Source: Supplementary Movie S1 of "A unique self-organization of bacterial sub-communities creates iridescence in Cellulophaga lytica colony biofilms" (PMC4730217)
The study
The authors examine colonies of the marine gliding bacterium C. lytica, already reported to be iridescent, using optical microscopy, spectrophotometry, electron microscopy, image analysis and optical modelling, to find the physical origin of their colour.

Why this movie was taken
It is part of the basic description of colony appearance. Strain CECT 8139 was streaked on marine agar and grown 24 h at 25°C. Black ink (1% v/v) was added to the agar to limit reflections of incident light. The colony was viewed with a Keyence digital microscope at x100 under epi-illumination while the plate was continuously rotated, so the field moves and the viewing geometry changes. There is no dye or fluorescent marker: colours are light returned by the sample, including any pigment. Single panel; black bands at top and bottom are empty. No scale bar, clock or structure labels are visible in the supplied frames, and the frame interval and rotation speed are not stated.

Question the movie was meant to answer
What does the colony look like at this magnification under direct light, and does its appearance depend on plate orientation?

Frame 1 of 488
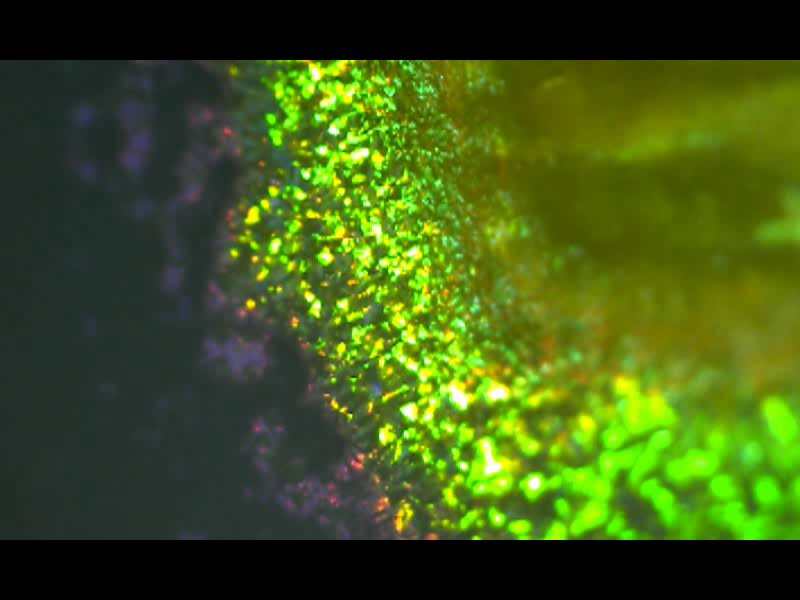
This is the margin of a *Cellulophaga lytica* colony, a living film of rod-shaped marine bacteria spreading over ink-darkened agar. The rods have no flagella; in related flavobacteria, gliding relies on adhesins moved along the cell surface, and such movement can bring neighbouring rods into alignment. Carotenoid pigment absorbs short wavelengths and gives these colonies a yellowish body tone, but it cannot easily explain intense hues that differ between neighbouring spots. Those more likely come from interference between regularly spaced, tightly packed cells, with each spot a domain of many rods, since single cells are not resolved here.

The 24-h colony is already optically patchy. Just inside its edge, a band of discrete domains returns strong light, mostly at middle wavelengths with some longer, suggesting that local spacing or tilt varies between them. The domains become finer toward the interior, where the film gives a dull, diffuse glow, probably from pigment and disordered scattering, although defocus may hide domains there. Faint patches beyond the bright edge are perhaps thin outposts of cells.

Rotating the plate tests the source: pigment colour should persist, while light from oriented cell arrays should change. One frame cannot yet separate these.

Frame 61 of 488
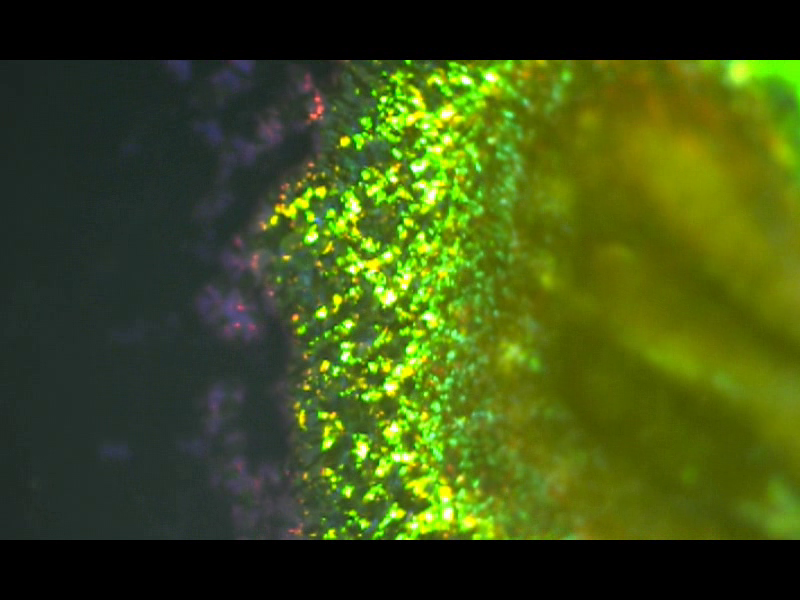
The colony itself probably does not rearrange over this interval. It is turned as one piece, slowly at first and then faster, so the margin, interior streaks and outlying patches swing round together. Gliding or growth would instead shift cells relative to one another.

The order across the margin survives the turn: reddish specks at the extreme edge, strong yellow-green domains behind them, then finer blue-green ones before the dull interior. That suggests that packing or tilt of the rods varies with distance from the edge, perhaps with film thickness or cell age. Within this band, individual domains do seem to brighten, fade or shift hue. Near the protruding lobe, strongly green spots give way to sparser, yellower ones, as expected if each domain reflects light in its own preferred direction, though changing focus could contribute.

The interior keeps its yellow-brown tone, consistent with pigment and diffuse scattering. The coarse bright domains leave the field, so their disappearance says nothing about their optics.

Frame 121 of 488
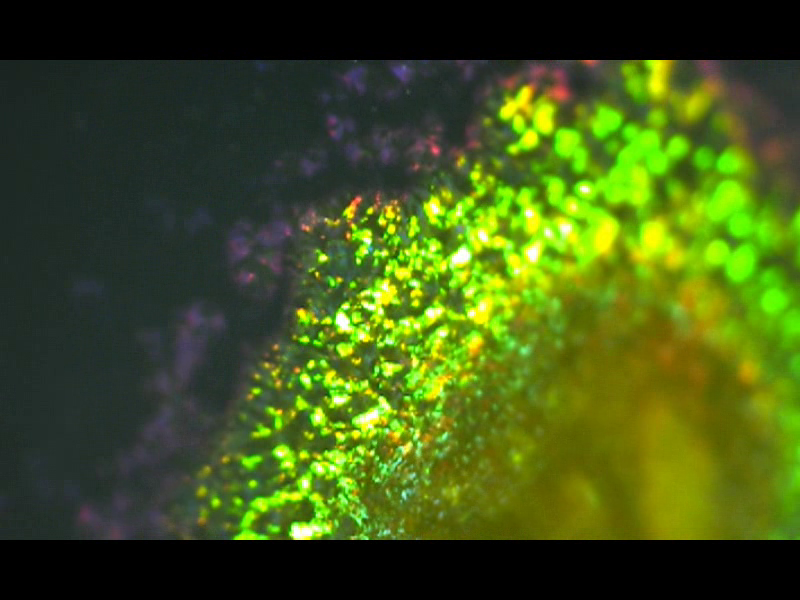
The colony's iridescent rim behaves like a mosaic of many small reflectors, not one uniformly aligned sheet of rods. As the plate turns, the rounded end of the growth comes into view, and the bright yellow-green band follows the margin around the curve. A single shared cell orientation would probably make some stretches go dark; instead the band stays bright on differently facing sides.

Individual domains are less constant. Along the inner fringe, once mostly blue-green, more orange specks appear, while neighbouring domains brighten or fade. Cell arrays tilted in different directions would do this as the light strikes them from new angles, and gliding is unlikely because the margin and outlying patches keep their layout. The violet-pink patches outside the rim and the yellow-brown interior change little.

The large round spots at the colony's end are mainly defocused domains, so the coarse domains described earlier should not be read as larger groups of cells.

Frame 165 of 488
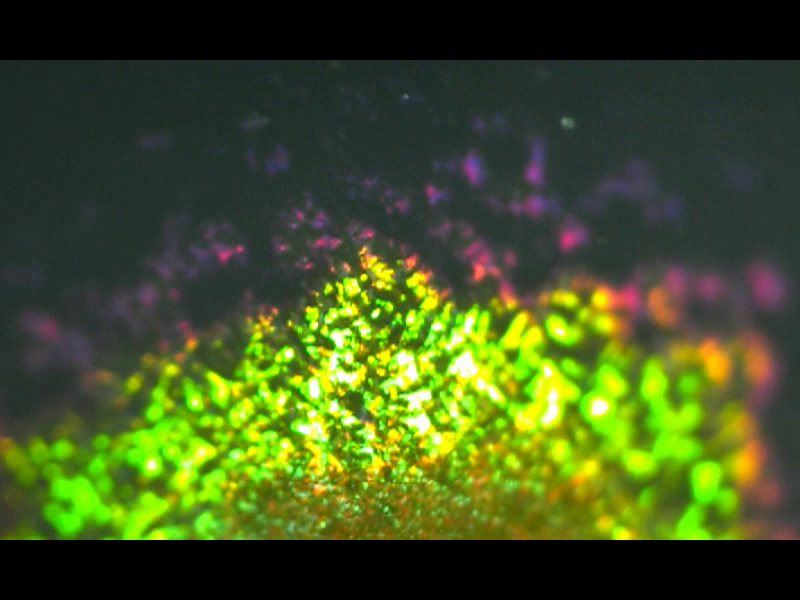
The colony's reflecting domains respond to orientation while their layout stays fixed. The small lobe tip keeps its outline as it turns, and it stays near the same place and roughly in focus, so uneven lighting or defocus explains little of its change. Domains just behind the tip, sparse with dark gaps before, now fill in with strong yellow-green. Cells there were probably present all along, in tilted arrays that only now send light into the lens. Pigment alone would not switch on this way.

The outlying patches were described as changing little, but near the tip they now shift from dull violet toward brighter magenta, so they too depend on angle and probably contain ordered cells.

Where a new stretch of margin enters, hue again runs from violet-magenta outside through red, orange and yellow to green inside. This repeated sequence suggests that cell spacing, tilt or film slope changes steadily inward from the edge; the movie cannot say which.

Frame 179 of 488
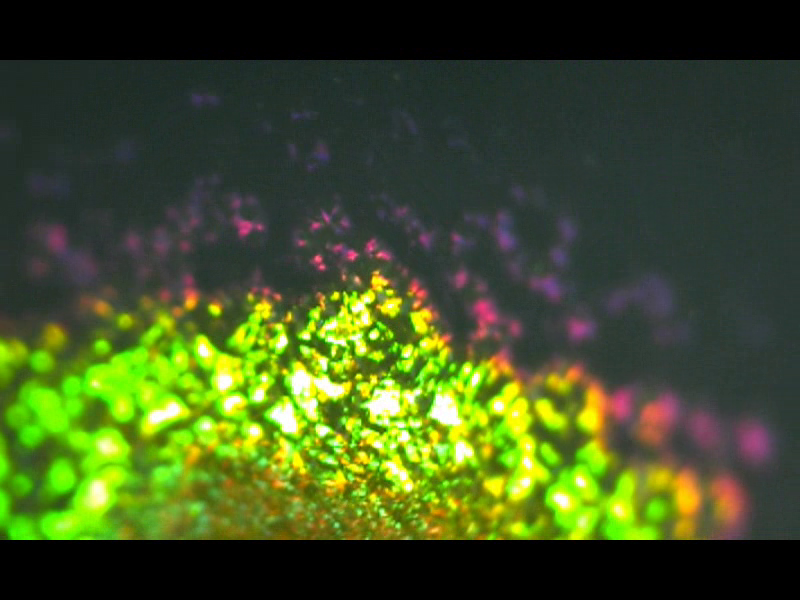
The colony's domains keep their colour better than their brightness through this small turn, which suggests that the two depend partly on different features of the cell arrays. Along the margin beside the lobe, individual domains can be followed as the colony swings round. The magenta, orange and green ones hold their order and nearly their hues, but one domain that was bright enough to saturate the camera fades to plain yellow-green. Behind the lobe tip, meanwhile, other domains flare to white, where saturation hides their true hue.

Hue probably follows local spacing or tilt between rods, while brightness depends more on whether an array happens to direct its reflection into the lens. The outlying patches also diverge: those just ahead of the tip turn pinker, while a violet pair to one side dims. Such opposite changes argue against uniform dimming of the light, although shifting focus or uneven illumination could contribute. The fixed layout still gives no sign of gliding, and the yellow-brown interior hardly changes.

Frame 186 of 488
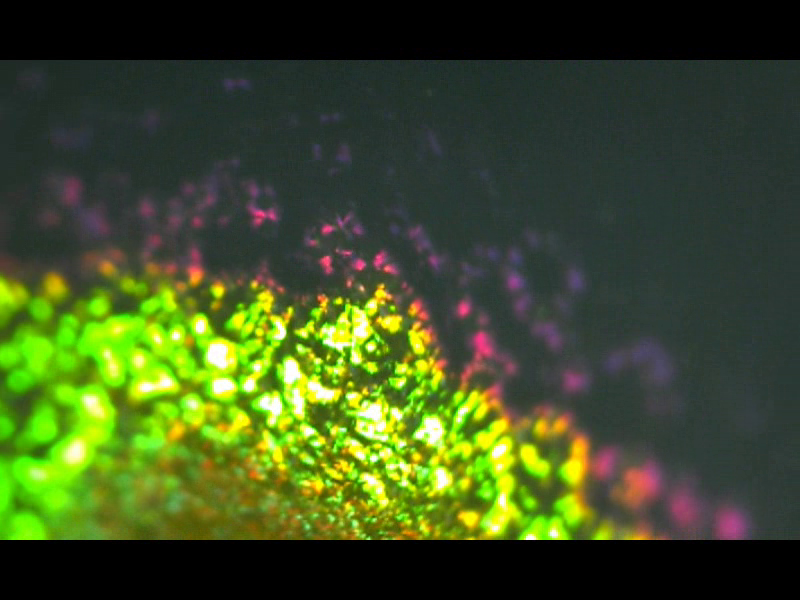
Individual domains in the colony switch their reflection on and off over a turn of only about ten degrees, so each probably sends light into a fairly narrow range of directions. On the flank beside the lobe, one yellow-green domain with a small bright core brightens steadily until much of it saturates, while the elongated domain next to it dims slightly. Behind the lobe tip, several domains that had flared to white shrink back to yellow-green with smaller cores. Neighbours responding oppositely suggest arrays of rods tilted differently within a few domain widths. Uneven lighting or focus may contribute, but would tend to affect adjacent domains alike.

Hue again holds better than brightness: the sequence from magenta through orange to green persists along the margin, and the pink patches ahead of the tip stay pink. The interior remains yellow-brown, as expected of pigment and disordered scattering. Domains keep their neighbours, so the cells show no visible rearrangement.

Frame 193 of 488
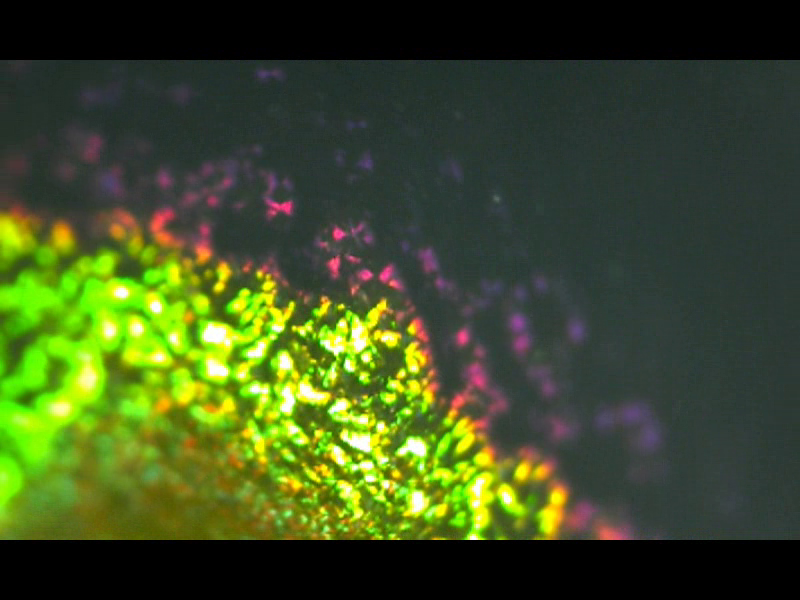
Small turns keep redirecting light from differently tilted cell arrays, and one patch now changes hue as well as brightness. At the margin behind the lobe, a dull pink arc of cells just outside the yellow-green band brightens progressively to red-orange, while the pink patches ahead of the tip stay pink. This tempers my claim that hue is the steadier property: cells at this thin edge may have reflections whose wavelength depends on angle, as interference predicts, or overlapping domains of different hue may be exchanging dominance.

Deeper in the rim, a triangular domain loses the near-white band along its base while small cores beside its apex and in the broad domain next to it brighten to saturation. Reflection therefore probably varies within what looked like single domains, which may contain curved or subdivided arrays of rods. Two neighbouring domains stay saturated throughout. Their outlines and neighbours persist, so turning explains these changes better than gliding, although drifting focus could alter the highlights.

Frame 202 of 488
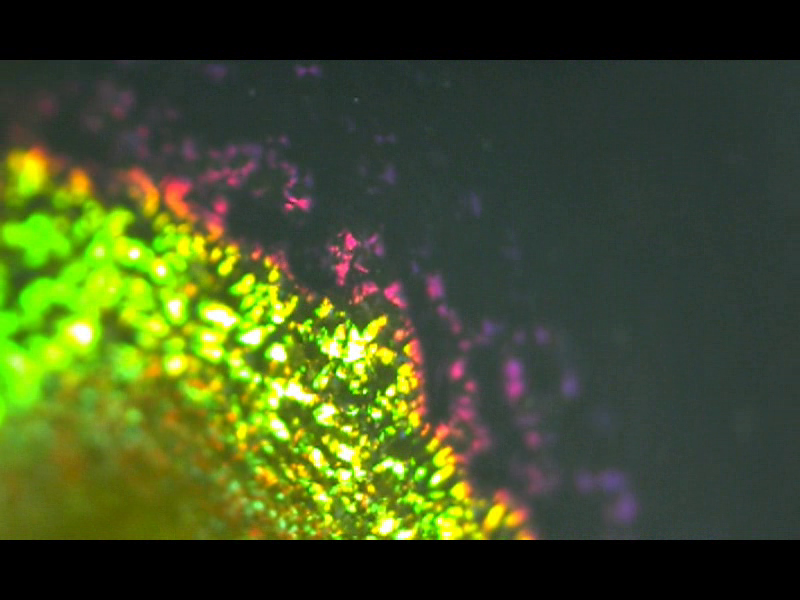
The rim's cell arrays keep passing the reflection between one another as the plate turns, and neighbouring arrays follow different courses. Deep in the rim, one green domain's broad yellowish highlight tightens into a saturated core, while the domain beside it fades to plain yellow-green. Two adjacent domains nearer the margin lose their white cores, yet a third next to them brightens to saturation. The fading ones stay green, so the cell spacing is probably unchanged and only the match between array tilt and lens has altered. A highlight that tightens within one domain could mean that the rods' tilt varies smoothly across it, though focus may contribute.

At the thin edge, the red arc brightens further and a duller orange arc beside it follows. The red arc now looks pinker outside and more orange inside, so its earlier hue change may partly reflect unequal brightening along a built-in gradient, not an angle-driven wavelength shift alone. Domains keep their neighbours, with no sign of gliding, and the interior remains yellow-brown.

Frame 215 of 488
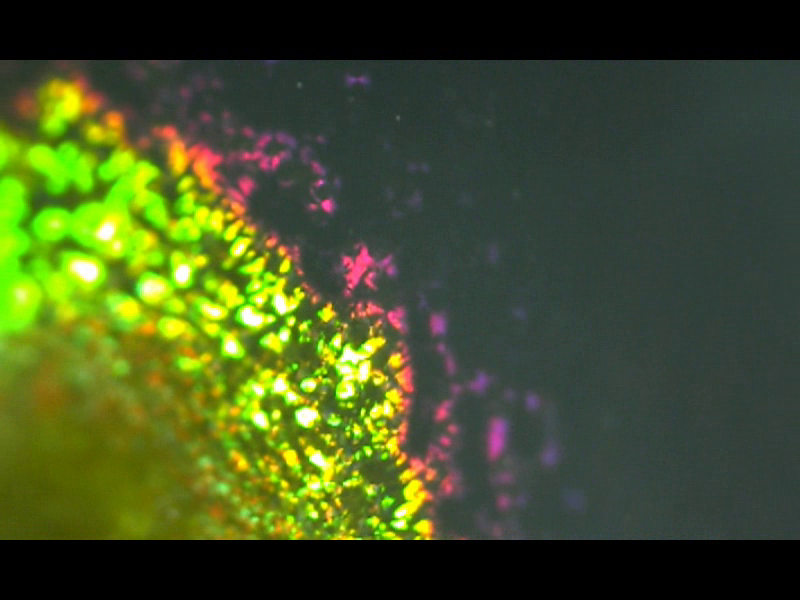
Reflection passes inward between neighbouring cell arrays as the colony turns about another fifteen degrees. Near the margin, a short row of domains loses its small white cores and stays green. Just behind them, a broad domain with only a faint yellowish highlight develops a point-like core, which then grows and saturates. The gradual rise suggests that rods within this domain have a spread of tilts, so more of them direct light into the lens as the angle improves.

Two neighbours set the limits of this behaviour. A lobed domain stays evenly green without ever flaring, while the domain with the tight core noted earlier stays saturated and broadens. Acceptance angles therefore probably differ widely between domains, so the narrow range I inferred earlier does not hold for all, though focus could alter core size.

At the edge, the red arc keeps its pink outer and orange inner sides, favouring a built-in gradient. Domains keep their neighbours, so gliding remains unsupported.

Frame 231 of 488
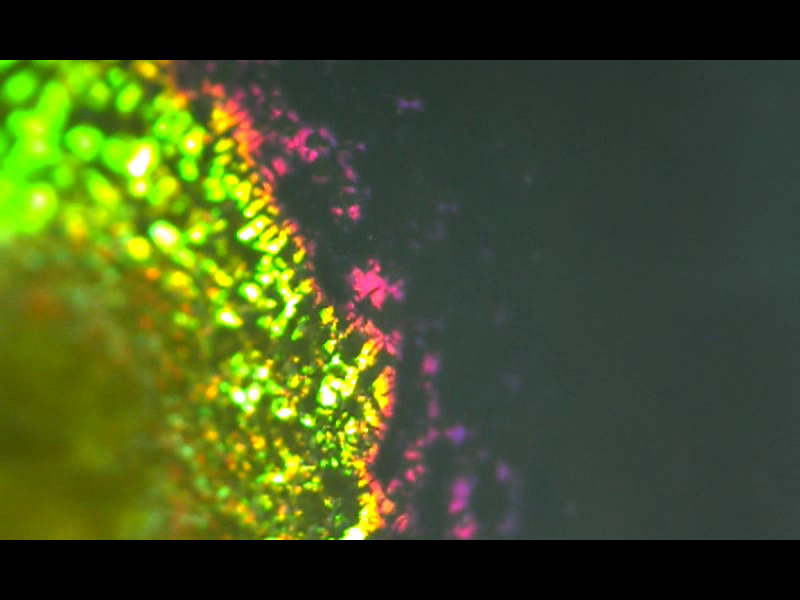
The domain singled out earlier for staying saturated now loses its flare, so its cell array has a broad but still limited range of reflecting angles. As the colony turns about fifteen degrees more, its white core shrinks, yellows and leaves a dull yellow-green domain. The broad domain beside it keeps a strengthening core, and a third, slightly nearer the lobe, stays pale throughout. A fade this gradual would fit rods whose tilts are spread around a preferred direction.

Several elongated domains along the margin meanwhile brighten to white. Reflection is therefore not simply passing inward, as I put it last time; arrays respond by their own tilt, wherever they lie.

At the thin edge, an arc of cells beside the pink patches goes from pink-red to orange-yellow, while the patches themselves stay pink and the nearest one brightens. An angle-dependent interference colour could cause this, but so could flaring of yellow domains just inside. The domains keep their neighbours, so the cells have not visibly moved.

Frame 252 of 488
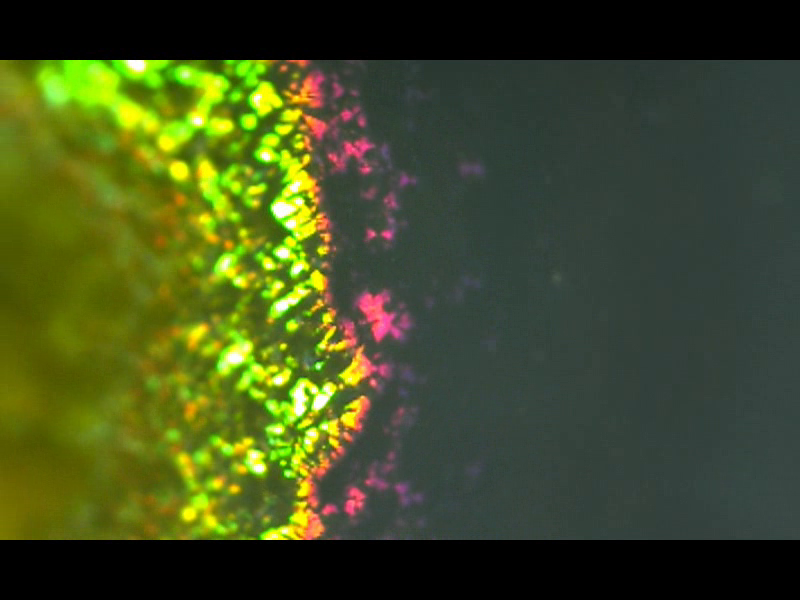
The rim's cell arrays go out of alignment one after another, so tilt may vary progressively along this stretch, though focus and illumination also change as the arrays travel. The broad domain whose core strengthened last time shrinks first and fades to yellow-green. The pale domain nearer the lobe, which had looked steady, then loses its white core and ends mottled yellow and green. So its constancy reflected a wider acceptance range, not an unchanging reflection. A round yellow domain touching it barely changes, which makes uniform dimming unlikely.

Along the margin, a row of elongated domains continues to brighten, its separate highlights merging into broad saturated areas. Outside the rim, patches beside the lobe sink from magenta to dim violet, while the compact patch ahead of the margin stays pink and the arc next to it becomes more evenly orange. Even thin outposts therefore seem to hold differently oriented arrays. The pigmented interior stays yellow-brown, and the cells show no visible rearrangement.

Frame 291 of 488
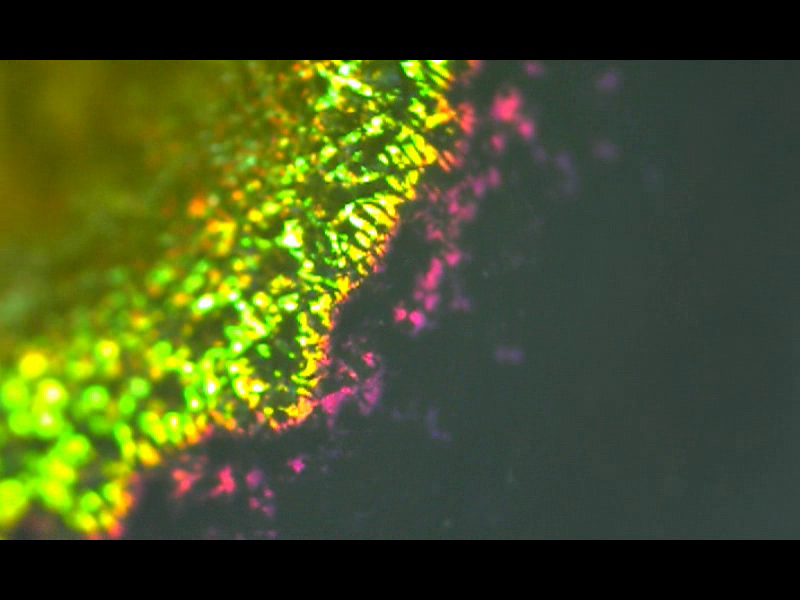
Hue and brightness both prove orientation-dependent at the thin edge as the colony turns about forty-five degrees. The compact outpost that had stayed pink through earlier turns splits into a narrow pink strip and dimmer violet-magenta pieces, so it probably holds several cell arrays with different tilts or spacings. Its steadiness was only a wide tolerance. Nearby outposts farther along the margin remain pink-red, which argues against uniform dimming.

In the rim, the merged saturated areas I described resolve into a row of parallel, yellow-green bars running roughly across the margin. They were therefore separate domains whose flare hid the gaps. Deeper in, a white-cored domain shrinks after an initial flare, while the curved domain beside it brightens and later narrows. Dull reddish specks at the inner fringe also seem to give way to green ones, perhaps different arrays entering alignment.

The swollen round domains on the incoming stretch are out of focus. The interior stays yellow-brown. Domains retain their neighbours, so no large-scale flow of cells is visible, though rods could glide within a domain unseen.

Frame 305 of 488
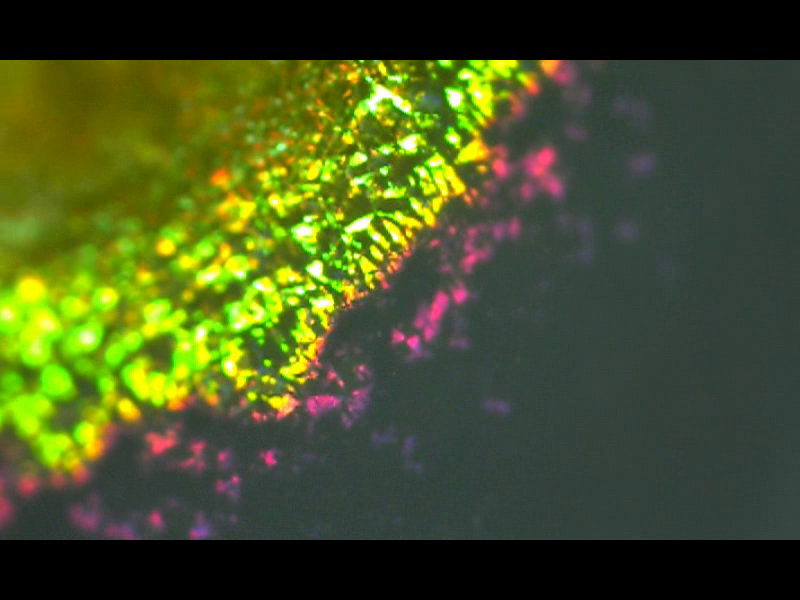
The colony's outposts repeat the behaviour of the main rim: two neighbouring cell patches trade brightness as the plate turns another ten to fifteen degrees. Outside the incoming margin, the redder patch strengthens while the pinker one beside it, initially the brighter, shrinks and dims. Both lie under nearly the same light and focus, so differently tilted arrays explain this best. Beside the lobe, the pink strip broadens into a compact patch, suggesting that more of its rods have entered alignment.

In the rim, a short row of domains near the margin shifts gradually from yellow-green with a whitish core to a fuller yellow. That could be an angle-dependent interference colour, or yellow-reflecting arrays gaining over green ones. Deeper in, one domain develops a bright core while another loses its yellow centre and turns evenly green; both are defocused, so their apparent sizes are unreliable.

The newly entering edge again runs from violet-magenta through red and orange to green, so this ordering recurs along the margin. Domains keep their neighbours, and the yellow-brown interior hardly changes.

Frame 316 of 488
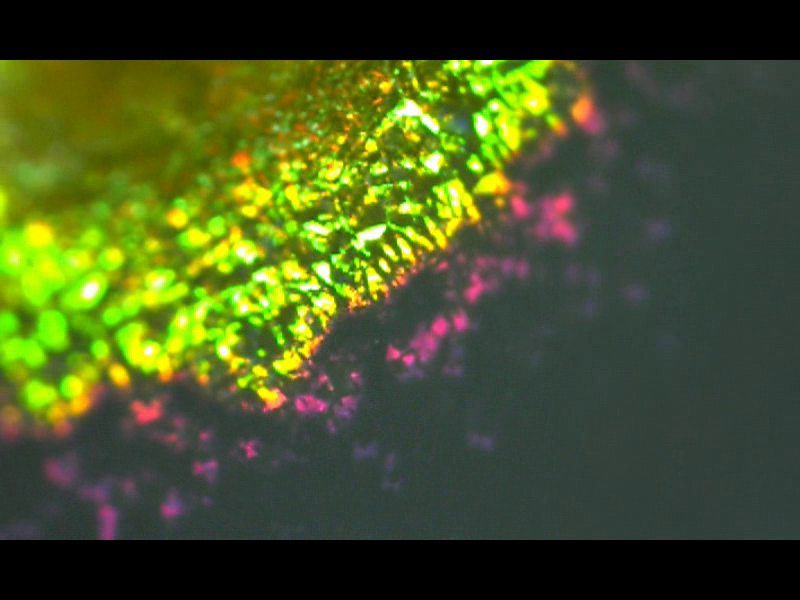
Cell arrays in the incoming rim enter and leave alignment independently as the colony turns about ten degrees more. One oval domain, already pale at its centre, brightens steadily until its core saturates, and the curved domain nearer the margin later gains a small white core. Between them and the edge, a rounded domain stays evenly green, while a cluster at the margin loses much of its yellow and becomes greener. These opposite courses under similar light favour differently tilted arrays over uniform dimming. Defocus still blurs this stretch, so the sizes of domains and cores are uncertain.

The colour change needs care: a strong green reflection can clip in the camera and look yellow, then white. Some green-yellow shifts that I attributed to interference or competing arrays may therefore be brightness changes alone.

Outside the rim, the red outpost holds its hue and outline. The cells keep their neighbours, and the pigmented interior hardly changes.

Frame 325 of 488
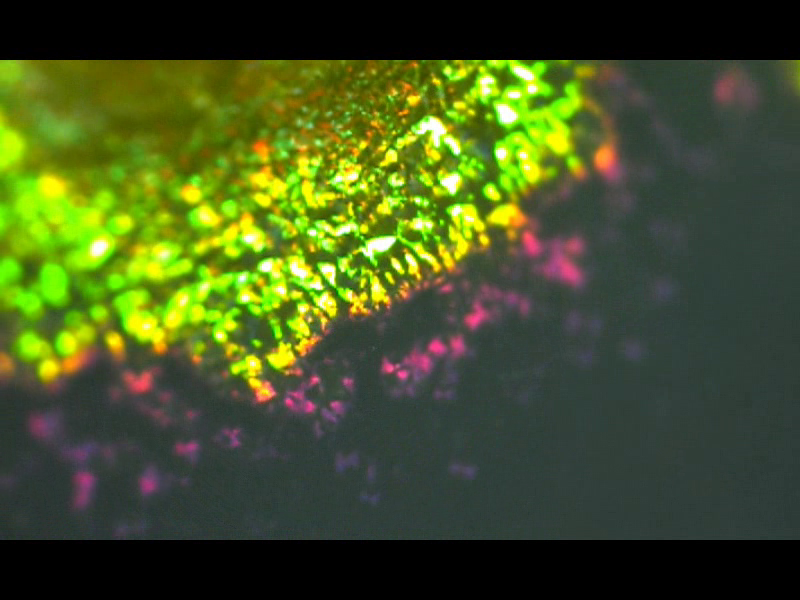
Two neighbouring cell arrays in the rim now differ in how long they stay aligned. As the colony turns about nine degrees, the curved domain that recently gained a white core keeps it at first, then gradually loses it, leaving a mostly yellow domain. The oval domain deeper in stays saturated, and the rounded one between it and the edge stays evenly green. The curved array therefore probably reflects over a narrower range of angles, perhaps because its rods are more uniformly tilted, though blur limits this comparison.

At the extreme edge, a dull orange domain brightens to yellow. Clipping may contribute, but its green light rises more than its red even in parts below saturation. The array's reflected wavelength has therefore probably shortened with angle, unless a yellow array has taken over from an orange one. Outside the rim, part of the compact pink outpost beside the lobe fades while its other pieces stay bright, supporting several arrays within it; focus may contribute.

The domains keep their neighbours, and the yellow-brown interior hardly changes.

